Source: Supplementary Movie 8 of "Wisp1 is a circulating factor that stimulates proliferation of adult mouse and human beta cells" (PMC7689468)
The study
The authors transplant adult mouse islets into the anterior chamber of the eye of young or adult mice, and of young mice with or without the gene for the secreted protein Wisp1, and ask how the recipient's systemic environment affects beta cell proliferation.

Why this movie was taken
It is part of a check on graft vascularisation. Islets from 20-week-old mice were placed in the eye of a postnatal day 16 Wisp1+/+ (wild-type) recipient; companion movies use Wisp1-/- littermates. The anaesthetised recipient was imaged live by confocal microscopy (25x water objective). Green: CFDA SE, a dye loaded into the islets before imaging (the movie legend calls it insulin, but it is not an insulin-specific label). Red: rhodamine-dextran, marking blood vessels. Single panel, described as 7-10 consecutive frames; no clock is printed, and it is unclear whether successive frames are time points or focal planes (z-step 300 nm in the methods). Scale bar 100 µm.

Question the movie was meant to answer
Are there dextran-labelled vessels in the islet graft, and how are they arranged?

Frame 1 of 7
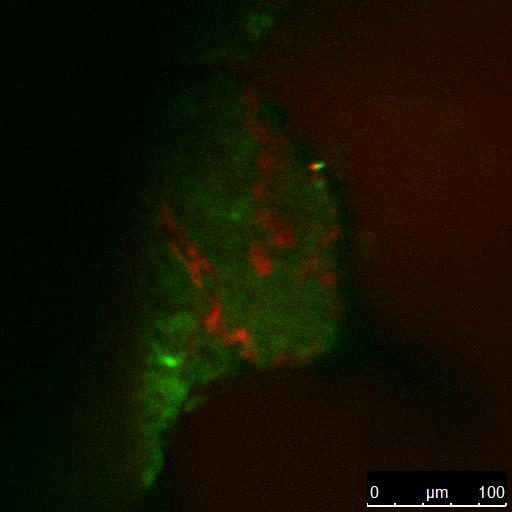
An islet is a compact ball of hormone-secreting cells, mostly beta cells, normally threaded by a dense capillary bed that brings glucose and circulating factors in and carries insulin away. Isolation cuts that blood supply, so a transplanted islet first lives by diffusion. In other eye-graft studies, vessels then grow in from the iris and join surviving donor endothelium. Here adult islet cells sit in a young wild-type mouse, and the check is whether its blood, and with it factors such as Wisp1, can reach them.

The graft already holds dextran-filled vessels, so it very probably has a connection to the recipient's circulation. One branching vessel runs along one flank, a winding chain crosses the interior, and shorter pieces lie near the opposite and lower margins. Most are about 5–12 µm wide, roughly capillary size; the gaps probably arise where tortuous vessels leave the optical section. CFDA SE, trapped after esterases in living cells cleave it, marks the tissue around them, strongest in a narrow extension at the base, but does not identify beta cells. The faint dextran-channel haze outside the graft could be leaked tracer or out-of-focus signal. One frame cannot show flow or vessel age.

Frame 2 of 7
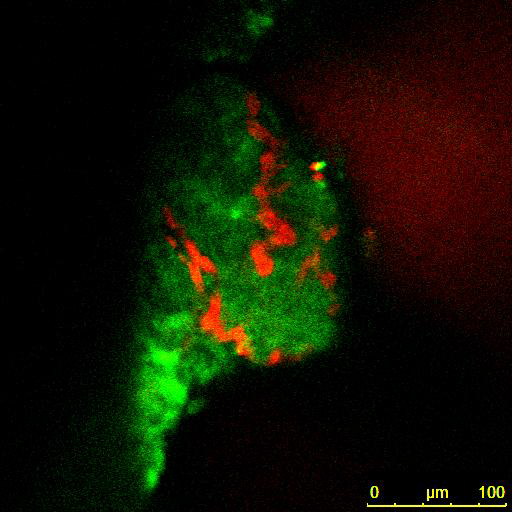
The graft's vascular layout has not changed. Only the display contrast has: bright structures gain while faint signal is cut to black, so this is not dye uptake, extra perfusion or vessel dilation. The same vessels keep their courses, as expected for a short interval or a nearby focal plane.

The stronger contrast shows the interior vessel as a nearly continuous, tortuous channel with short side spurs, probably branches leaving the section. It supports a bed that reaches the islet core as well as its edge, though the flank vessel still breaks below its fork, so a single connected network is not shown. Vessel spacing is uneven: about half of the islet body lies within roughly 5–8 µm of a visible vessel, but cells in the lower interior lie up to about 25–30 µm away, two or three cell widths. In native mouse islets almost all beta cells contact at least one capillary (PMC11343897), so those cells look poorly served here unless other vessels lie above or below.

The raised black level hides much of the dextran-channel haze, so its apparent restriction to one side cannot be read as where the tracer is. The absence of a bright halo around the graft vessels makes heavy local leakage less likely, although a weak one would also be cut.

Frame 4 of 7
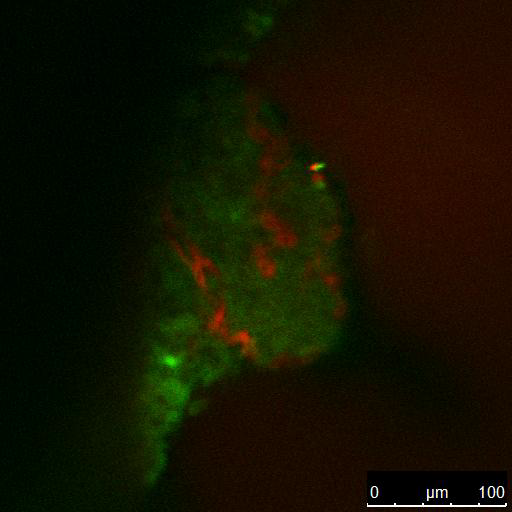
The graft's vessels keep the same overall layout, with no visible sprouting, regression or rupture. Display contrast has returned to the first frame's level, so the dimming since frame 2 is not lost perfusion and the vessels' apparent narrowing is not constriction; typical widths, about 6–12 µm, match the first frame.

Small local differences suggest a slightly different focal plane or minor tissue movement. The flank vessel's two segments, separated by a gap in the first frame, now join below the fork into one channel about 115 µm long, while its upper end fades. At the opposite margin a faint profile is fuller and nearly meets its neighbours. The interior vessel and its side spurs are little changed from the first frame; they only looked stronger under frame 2's contrast. A gap that closes without any vessel growing supports the view that many gaps are vessels leaving the section, so the single-plane spacing probably overstates how far cells lie from blood.

In the basal extension, CFDA SE again resolves rounded units with dimmer centres, probably dye-filled cytoplasm around nuclei; their identity remains unknown.

The dextran-channel haze lies both beside and below the graft, as in the first frame, and still does not concentrate around graft vessels as obvious leakage would.

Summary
An islet depends on a capillary bed to sense glucose, receive circulating factors and release insulin. This adult graft in a young wild-type eye already holds dextran-filled vessels in frame 1: a branched vessel along one flank, a winding vessel through the interior, and short profiles at the opposite and lower margins. The dye probably arrived in recipient blood. Frame 2 shows the same vessels under higher display contrast, and frame 3 repeats frame 2 exactly, so the file holds six distinct images. In frame 4 the flank vessel's two segments join into one channel of about 115 µm. The largest change comes in frame 5: a vessel now runs unbroken from the flank around the lower pole, about 150 µm, while the interior vessel is reduced mainly to two short pieces and much of the basal extension disappears. Frames 6 and 7 bring part of the extension back. This partial return fits tissue movement or a changing focal plane, not vessel growth or loss. Vessels keep widths of about 6–12 µm, with no sprouting, regression or rupture. The movie therefore records an established vascular state, not its formation. With no clock, neither flow nor growth rate can be measured.

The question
Yes, the graft contains dextran-labelled vessels in every frame. They form a tortuous, branching, unevenly spaced pattern: a vessel along the flank and lower pole, beaded profiles on the opposite margin, and a vessel winding through the interior. They cover roughly 15–25% of the islet body's section, a figure inflated by blur, so it gives no evidence of an unusually sparse bed; a volumetric density of about 21% has been reported for mouse islets (cited in PMC13313501). Cells in the lower interior still lie up to about 25 µm from the nearest visible vessel. Frame 2 shows interior continuity best and frame 5 the peripheral vessel. The arrangement is only partly answered: no link to an iris vessel is seen, and a few planes cannot prove one connected network. The movie cannot show whether endothelium is donor or recipient. The two companion movies from Wisp1-/- recipients also show dextran-filled vessels in or on their grafts, so Wisp1 in the recipient is not strictly required for some vascularisation; whether it changes the amount needs quantification across grafts.

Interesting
First, the flank vessel proves to be part of a longer vessel that follows the islet's edge, while the interior vessel winds and bulges. They may differ in origin or maturity. In other eye grafts, larger vessels appear first and smaller capillaries follow, built from both surviving donor and iris endothelium (PMC8104082). Confidence is low here; a full stack using labelled donor endothelium and pericyte staining would test it.

Second, the basal extension carries the strongest CFDA SE signal but almost no visible vessels. Its cells may have taken up more dye, have higher esterase activity, or be non-islet tissue. Its typical signal is only modestly above the islet body's, about a quarter in frame 1, with much brighter spots; frame 2 exaggerates this. Insulin, glucagon, exocrine and stromal stains, with a viability dye, would separate these.

Third, the diffuse dextran-channel signal lies beside and below the graft in every frame, faintest below in frames 2 and 3 because their contrast cuts it. A similar smooth haze borders the grafts in three companion movies, which favours tracer in the aqueous humour over leakage from this graft, though autofluorescence or out-of-focus signal remains possible. Confidence is moderate to low; imaging before and serially after dextran injection, with different dextran sizes, would distinguish these.

